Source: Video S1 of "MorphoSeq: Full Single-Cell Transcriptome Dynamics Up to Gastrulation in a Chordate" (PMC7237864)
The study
The authors combine single-cell RNA sequencing of dissociated embryos with live light-sheet imaging of intact embryos of the ascidian Phallusia mammillata, to link gene expression with cell position, shape and lineage.

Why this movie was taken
It is part of the basic imaging of normal, untreated development, used for segmenting and tracking cells. Eggs were injected before fertilization with mRNA for PH-Citrine (cell membranes; apparently green here) and H2B-mCherry (nuclei/chromatin; apparently red here). The embryo developed in artificial sea water and was imaged by multi-view light-sheet microscopy (MuVi-SPIM) from four orthogonal angles, with image planes 1 µm apart and a stack every 2 min. The paper states that imaging ran from the 2-cell stage up to the gastrulation period; the exact span of this file is not given. Single panel, with no clock or scale bar visible in the frames supplied; the real time between movie frames is not stated.

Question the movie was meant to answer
How do the cells of the whole embryo divide, change shape and become arranged over time during early development?

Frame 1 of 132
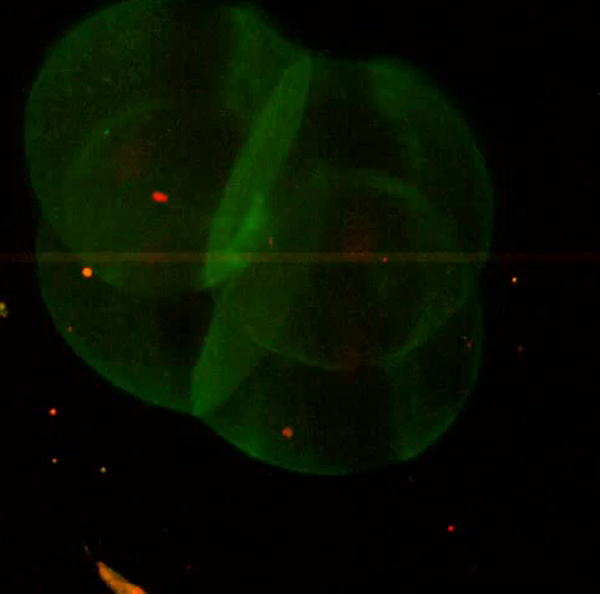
This is an embryo of the ascidian Phallusia mammillata, apparently at the four-cell stage, with its blastomeres between divisions. Four rounded lobes meet at furrows, and two pairs overlap in this projected view. PH-Citrine marks the plasma membranes, most strongly in the broad sheets where neighbouring blastomeres press together and their two membranes lie face to face. H2B-mCherry gives about four faint, diffuse patches, roughly one per cell, which fits decondensed interphase chromatin, though weak early reporter translation could also keep them dim. The compact bright bodies, including one lying over the embryo, are debris or imaging specks rather than nuclei or polar bodies.

In ascidians generally, early cleavage partitions the egg without growth, so cells become smaller as they multiply. Maternal determinants in the egg cortex and cytoplasm, together with contact-dependent signals, assign fates within a nearly invariant, bilaterally symmetric lineage. The first cleavage normally separates left from right and the second anterior from posterior, but I cannot assign these axes here.

No perturbation is applied. The recording follows membranes and chromatin to reveal when cells divide, how they are oriented, and which neighbours they touch toward gastrulation, providing the geometric counterpart to single-cell transcriptomes.

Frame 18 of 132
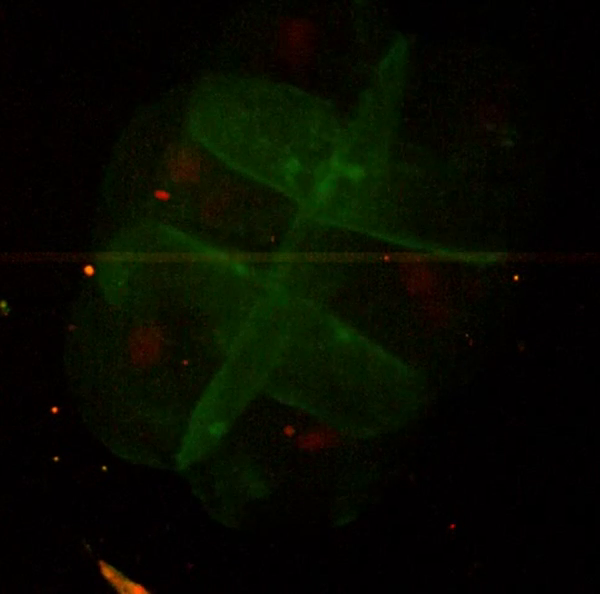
The blastomeres have completed a round of cleavage, apparently taking the embryo from four to eight cells. They first pressed together: the outer furrows shallowed and the contact sheet between neighbours became continuous, suggesting an interphase rise in adhesion relative to cortical tension, although turning of the embryo also swings that sheet into view. The lobes then rounded as incomplete new membranes appeared beside the old contact. Division was fast and roughly synchronous, as expected of early cycles driven by maternal cyclin-CDK activity. The partitions now form broad sheets branching from the long central interface, probably through actomyosin furrowing plus membrane addition.

The faint H2B-mCherry patches vanished before cleavage, as expected when chromosomes condense and nuclear envelopes release unbound histone, then returned as about eight diffuse patches, fitting daughters that have re-formed interphase nuclei. Their greater clarity supports the idea that weak early translation limited the first signal. One PH-Citrine spot predates this cleavage and slides along the long contact as the embryo turns, so it may be a polar body or an older midbody; newer puncta on the branching contacts could be midbody remnants or membrane folds. In ascidians the third cleavage normally separates animal from vegetal cells, but I cannot identify that axis here.

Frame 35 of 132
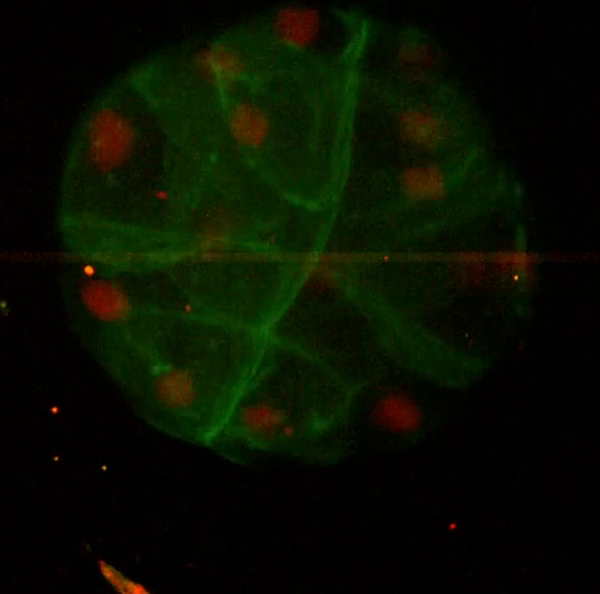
The embryo has gone through another nearly synchronous cleavage, apparently from eight to sixteen cells. H2B-mCherry nuclei first shrank to grainy patches, then almost vanished, fitting chromatin condensation and nuclear-envelope breakdown, which releases unbound histone into the cytoplasm. Small patches soon reappeared in pairs as new membranes formed. These nuclei then enlarged more slowly into about fifteen visible discs, as expected when re-formed envelopes import protein and chromatin decondenses. Their greater brightness, with stronger PH-Citrine, suggests continuing translation of the injected mRNAs.

The blastomeres were bulging at division, but have since flattened against one another, giving the embryo a smooth, round outline. This repeats the earlier mitotic rounding and interphase compaction.

One long contact persists through the division, with roughly matching cells on either side, so it is probably the left-right midline. Small cells flank one end; they may be the posterior vegetal pair, which ascidians generate by unequal cleavage at this stage, but overlapping depths leave this unproven.

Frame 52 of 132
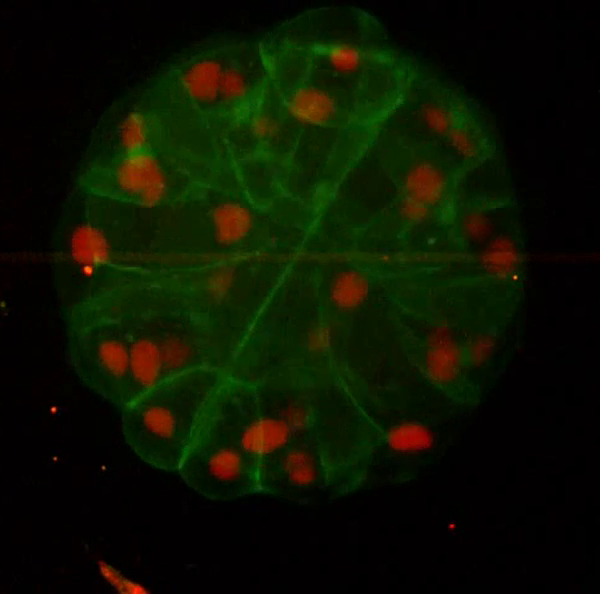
The embryo has passed through another cleavage, apparently from 16 to about 32 cells, and synchrony is loosening. Some nuclei resolved into grainy chromosome clusters while others were still smooth interphase discs; most cells then bulged and separated paired chromatin masses in a quick burst. At the end of the midline where the small cells lay, a cell on each side split its chromosomes, and the inner daughter on each side became a small, round, bulging cell beside the midline. This fits the unequal divisions by which ascidian germline precursors form at the posterior pole, the smaller daughter keeping the germ plasm [PMC8691831], so that end is probably posterior.

At the opposite, putative anterior end, two cells flanking the midline still held clumped chromosomes when most other daughters had rebuilt nuclei, and divided last. In ascidians, vegetal cells with nuclear β-catenin have shorter cycles at this stage, so animal cells divide after them [PMC5319837]; these two are probably animal cells.

Chromosomes stay visible through mitosis, unlike before, probably because more H2B-mCherry has accumulated. Nuclei then swell, and the lobes flatten back into a compact embryo, with some late cells still protruding. The long PH-Citrine contact persists, supporting its identity as the left-right boundary.

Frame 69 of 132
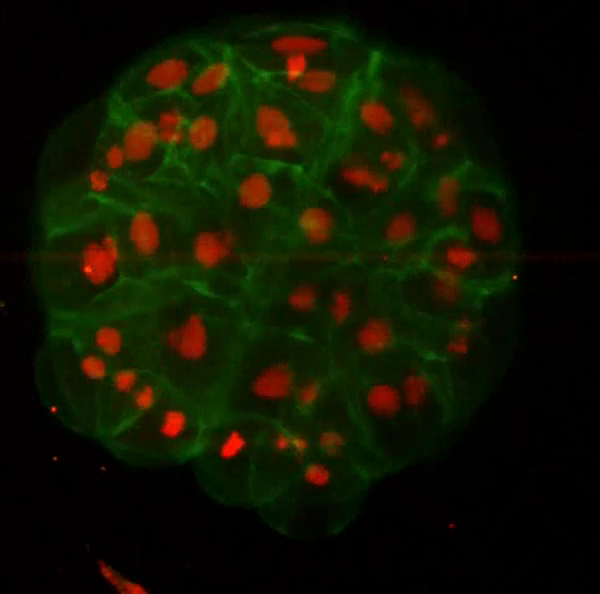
The embryo is passing from 32 cells toward about 64, and its cell cycle has split into at least two waves. All nuclei first swelled in interphase; then one set condensed, aligned into plates and separated in a quick burst while large, smooth nuclei persisted among them. As those daughters rebuilt nuclei, a second set condensed, and several of these have now divided too. The interspersed states fit two overlapping hemispheres on different schedules. In ascidians, most vegetal cells divide first, giving a roughly 44-cell stage before animal cells follow, so the first wave is probably vegetal.

Two compact chromosome masses flanking one end of the midline remain in mitosis beside freshly divided neighbours. Their mirrored timing supports bilateral symmetry, but does not prove they are germline precursors.

Rounding cells bulge from the outline wherever mitosis is under way, while early dividers flatten again, so compaction is now regional. New PH-Citrine partitions obscure the formerly continuous midline contact.

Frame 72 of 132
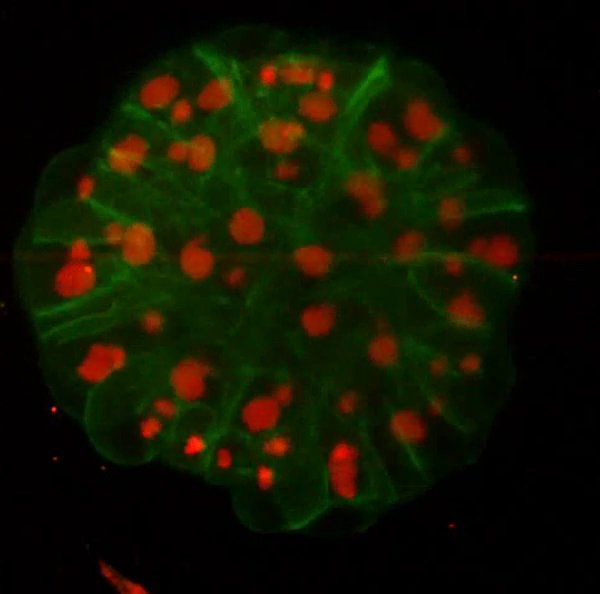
The embryo is finishing its passage to about 64 cells, as the last visible dividers separate their chromosomes and most other cells re-enter interphase. The two late chromosome masses flanking one end of the midline entered anaphase almost together, each resolving into two grainy clusters that then moved apart. The resulting four H2B-mCherry bodies are still small and compact, so nuclear rebuilding has barely begun. This shared delay on both sides strengthens the case for the posterior germline pair, B6.3, which in ascidians divides late and unequally into B7.5 and B7.6; unequal daughter size cannot be confirmed here.

At the opposite end, another small chromatin mass resolves into two separating bodies, perhaps a second late division or overlapping nuclei moving apart. Elsewhere, recent daughters' nuclei round up, while larger nuclei remain smooth, as expected of earlier dividers in interphase.

Many central nuclei shift together toward the putative posterior end as its bulges shrink, so the embryo has probably rolled slightly; this is not evidence of gastrulation.

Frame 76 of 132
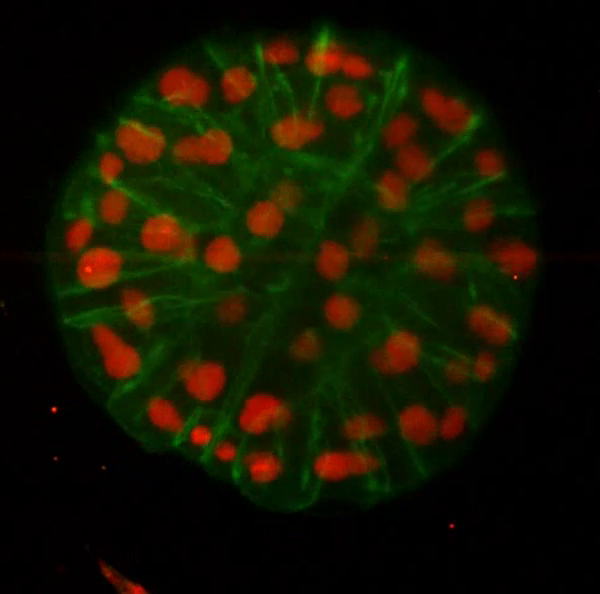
The embryo is entering interphase together at about 64 cells: daughter nuclei are rebuilding while the cells compact. Small H2B-mCherry bodies swell into smooth discs approaching the size of the older nuclei, as expected when re-formed envelopes import protein and chromatin decondenses. Over the same interval the bulges flatten, fastest at first, and the outline becomes nearly circular. PH-Citrine contacts sharpen into straighter, radial partitions, so mitotic cortical tension has probably fallen and adhesion now spreads neighbours against each other.

The exception is the putative posterior end. Of the four late bodies, the two nearest the midline stay small and bright, while the outer ones become larger and more diffuse, though overlapping nuclei may exaggerate this. Small, membrane-ringed cells there fit the unequal B6.3 division, with the inner pair probably the germline B7.6 cells and the outer pair B7.5. This strengthens the earlier germline and polarity assignment, without a molecular marker to prove it. No invagination is visible.

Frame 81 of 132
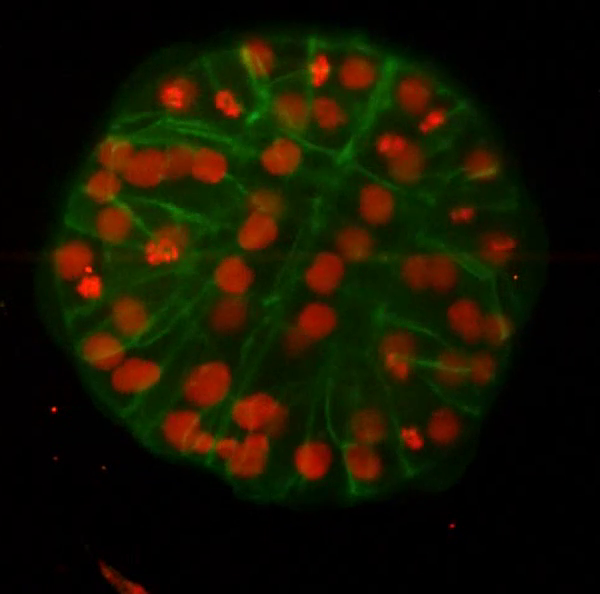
About eleven cells are leaving interphase and entering mitosis, starting the step beyond 64 cells while the rest stay in interphase. Cells on one flank condense first, and their partners across the midline are still only grainy one frame later, so one side runs slightly ahead. By the end, smooth H2B-mCherry discs have become compact chromosome masses on both sides; none has clearly entered anaphase. These cells form a peripheral ring, roughly mirrored across the midline, and some bulge at the outline as they round up.

In ascidians, the 64-to-76-cell step normally involves about twelve vegetal cells, including notochord, nerve cord and muscle or mesenchyme precursors, while endoderm and ectoderm wait. The number and arrangement fit, but identities are inferred. The interphase I called shared was therefore only a brief overlap between schedules.

Non-dividing nuclei keep swelling. The putative B7.6 pair also enlarges and dims but remains smaller than its neighbours, fitting nuclear rebuilding in small cells. The long PH-Citrine midline contact is clearer again, supporting bilateral organization. No invagination is visible.

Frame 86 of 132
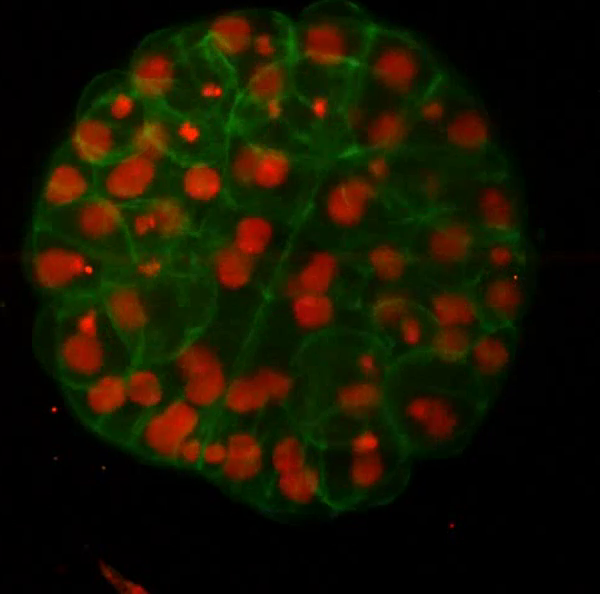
The embryo has carried its mitotic ring through anaphase, probably advancing from 64 to about 76 cells. Chromosomes align into plates, split quickly and travel apart, first on one flank and last beside the putative anterior midline, so the ring is only loosely synchronous. The other nuclei stay smooth and large, and the small putative B7.6 pair also remains in interphase, so cell cycles are now clearly lineage-specific.

Shape change peaks after chromosome separation starts: dividing cells swell into round PH-Citrine contours, and the outline becomes lobed. Actomyosin tension and mitotic pressure probably drive this rounding, which may also push neighbouring interphase nuclei aside. The separated chromatin masses are still compact, so nuclear rebuilding has barely begun.

Spindle axes differ between cells: one flank cell divides roughly along the midline direction, the late near-midline cell across it. In ascidians, A-line neural precursors normally divide mediolaterally here, but this cell's identity is a guess. These bulges are mitotic, not evidence of gastrulation.

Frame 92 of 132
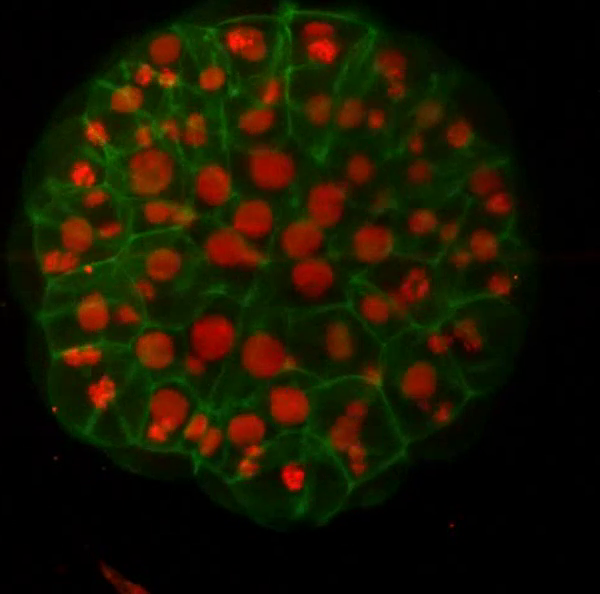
The embryo is handing mitosis from one cell population to another: the vegetal-like ring is rebuilding its nuclei while many cells that had waited start to divide. In the ring's daughters, small compact H2B-mCherry masses swell into smooth discs, as expected when envelopes re-form and chromatin decondenses. The lobes relax within the first few frames and PH-Citrine contacts sharpen, repeating the post-mitotic compaction.

From about halfway through, nuclei around the periphery turn grainy and then condense into bright chromosome clusters or plates, on both flanks and at both ends of the midline. Clear, widespread anaphase is not yet visible, though faint outer contours bulge as cells round up. In ascidians the ectodermal animal cells normally divide next, on the way to about 112 cells, so these are probably animal cells lying beneath.

The central nuclei stay large and smooth, which fits endoderm precursors pausing before gastrulation. The putative B7.6 pair also remains undivided. Central nuclei and this pair shift together, so slight rolling is likelier than invagination.

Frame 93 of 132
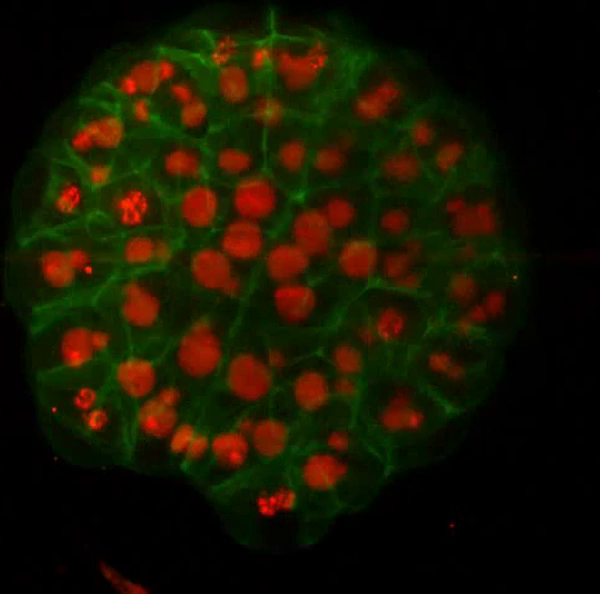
The embryo's peripheral cells are advancing through mitosis, and the first clear chromosome separation of this wave appears. On one flank, near the putative posterior end, a compact H2B-mCherry cluster has resolved into two small, ring-like daughter masses. More laterally, a large, smooth nucleus has broken into grainy chromosomes in a single step, so this wave may also include some large-nucleus cells, whose identity is unclear. Another cluster near the posterior edge remains condensed, possibly entering anaphase. Dividing cells round up, probably through cortical tension, and the outline becomes scalloped, with the largest bulge at that end.

The central nuclei stay smooth and the putative B7.6 pair stays small and undivided, supporting lineage-specific timing. Nuclei across the visible face move together toward the putative posterior, farthest in the anterior and central regions and least for that pair. Rolling, perhaps driven by the bulging, probably explains most of this; a small tissue movement cannot be excluded, but no invagination is visible.

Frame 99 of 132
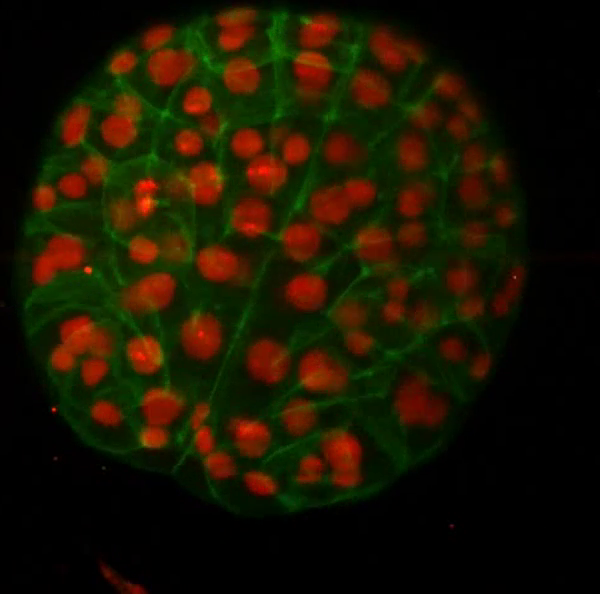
The embryo is finishing the wave of peripheral divisions, probably bringing it to about 112 cells. The posterior cluster and others around the rim separate first, then their small H2B-mCherry masses smooth out and swell as nuclei are rebuilt. The scalloped outline relaxes almost to a circle, and PH-Citrine contacts sharpen as mitotic tension probably falls and neighbours re-adhere.

Two large-nucleus cells run later, at roughly mirrored places across the tilted midline. One seems to divide midway, when its grainy chromosomes give way to small nuclei; its counterpart holds condensed chromosomes longer, inside a rounded contour, and enters anaphase only at the end. They are probably a bilateral pair of vegetal cells with a slight timing offset; their fate is unknown.

Central, putative endoderm nuclei stay in interphase, and the putative B7.6 pair remains small and undivided. Most visible nuclei drift back anteriorly as the posterior bulge shrinks, supporting the earlier rolling interpretation. No invagination is visible.

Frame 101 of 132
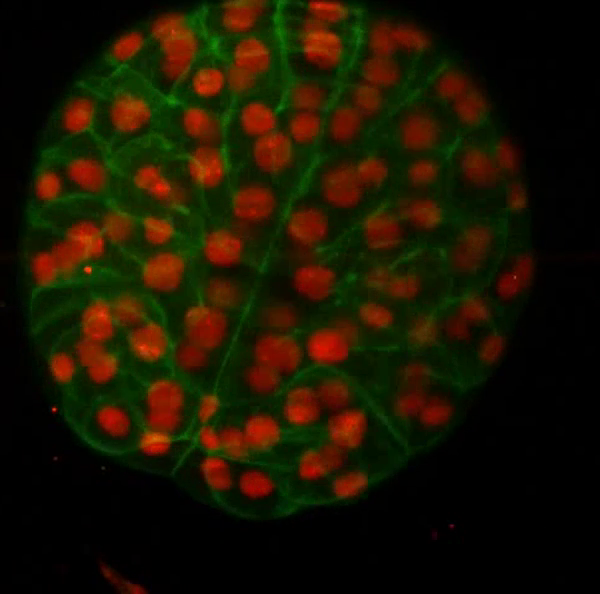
The embryo is completing the late vegetal-like division and settling into a largely interphase state, probably near 112 cells. The flank cell that lagged behind its counterpart is now leaving mitosis: its two compact H2B-mCherry masses dim, broaden and smooth, fitting chromatin decondensation and nuclear rebuilding, and its rounded PH-Citrine contour gives way to interrupted, angular contacts as cortical tension probably falls. No other clear metaphase or anaphase figure remains in view.

The embryo also rolls, faster in the second step. Well-resolved nuclei on the near face move toward the putative anterior, farthest at that end, while several dim nuclei, probably on the far side, stay put or slide the opposite way and emerge from behind them. These newly exposed bodies are therefore mostly unmasked nuclei, not new divisions; opposite movement on the two sides favours whole-embryo rotation over tissue flow. The putative B7.6 pair moves least and remains small and undivided. No invagination is visible.

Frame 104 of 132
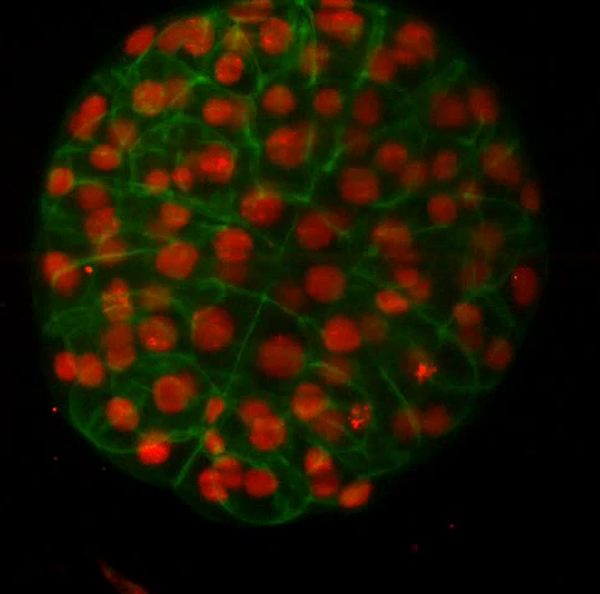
The embryo's pause in interphase is ending: mirrored cells on the two posterior flanks are entering mitosis. Two cells on one flank have their smooth H2B-mCherry nuclei replaced by grainy, compact chromosome clusters, as in prometaphase. Across the midline, at least one nucleus at a matching place has just turned grainy, so this side runs slightly behind. None has separated its chromosomes, and their lineage is unknown. Almost nothing moves before a single abrupt step, so frames were probably held or skipped and this step gives no rate.

The late flank division is now complete, its two touching chromatin masses having become separate, small round nuclei. Central, putative endoderm nuclei stay large and smooth, and the putative B7.6 pair remains undivided.

The PH-Citrine midline contact now meets transverse contacts near the embryo's centre. Neighbours may be rearranging their surface junctions before gastrulation, but overlapping depths or further rolling could also expose them. No invagination is visible.

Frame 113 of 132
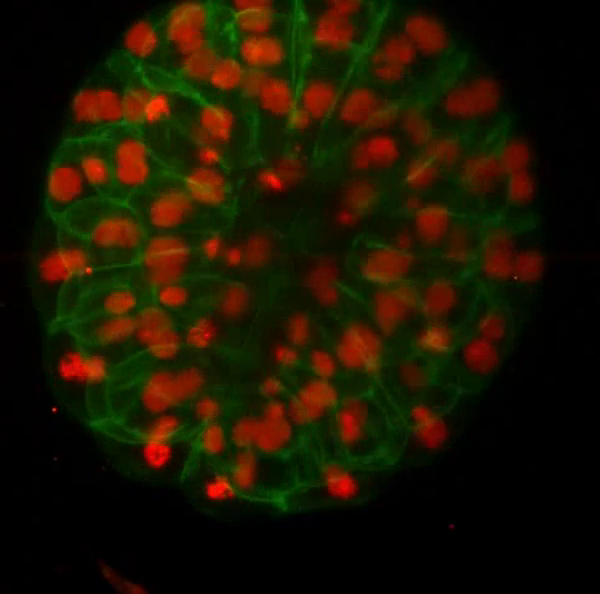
Gastrulation has begun: the central vegetal cells, probably endoderm, are sinking inward, and they divide as they sink. Their large nuclei stay smooth at first, then turn grainy from about midway. About six, roughly three on each side of the midline, become compact chromosome masses; by the end one on each side has resolved into a separated pair, while others still hold plates or clusters. The long central interphase is therefore over. The dim discs left beside these masses are probably far-side nuclei.

Over the same frames the central PH-Citrine contacts fade and those around them become radial, converging on a dark hollow. Simple rolling would not produce this centred change, which also supports the vegetal identity of this face. In ascidians, Rho-kinase-dependent apical myosin constricts this plate [PMC7966737] and apicobasal shortening then bends it; those forces are inferred here.

Surrounding cells also keep dividing. The mirrored posterior-flank pairs separate their chromosomes before midway, one side about a frame ahead, and have rebuilt small nuclei by the end. Several peripheral, mostly posterior nuclei condense late, so division and invagination overlap. The putative germline B7.6 pair remains small and undivided.

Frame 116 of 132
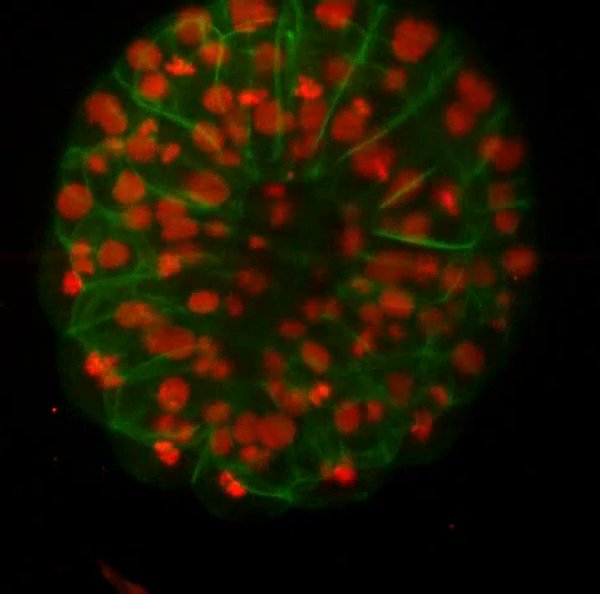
The embryo is drawing its vegetal surface in around the hollow while another bilateral set of cells divides. Nuclei shift inward from three sides, farthest from the anterior and less from both flanks, while those at the posterior margin hardly move. Rolling alone would not make opposite flanks converge, so this supports invagination. Several nuclei beside the hollow are elongated toward it, and radial PH-Citrine contacts sharpen, so their cells are probably being stretched as the endoderm sinks. The sinking central cells seem to finish dividing: their last condensed masses give way to small nuclei lining the hollow.

Anterior to the hollow, an arc of nuclei condenses first; chromosome clusters or plates then form, with two roughly mirrored across the midline. In ascidians, neural and notochord precursors occupy this region, but I cannot tell which these are. On one flank, an earlier condensed mass splits into two parallel bodies in the last step, a probable anaphase. The posterior rim clusters only begin to look two-lobed. Crowding now hides the putative B7.6 pair, so its state is uncertain.

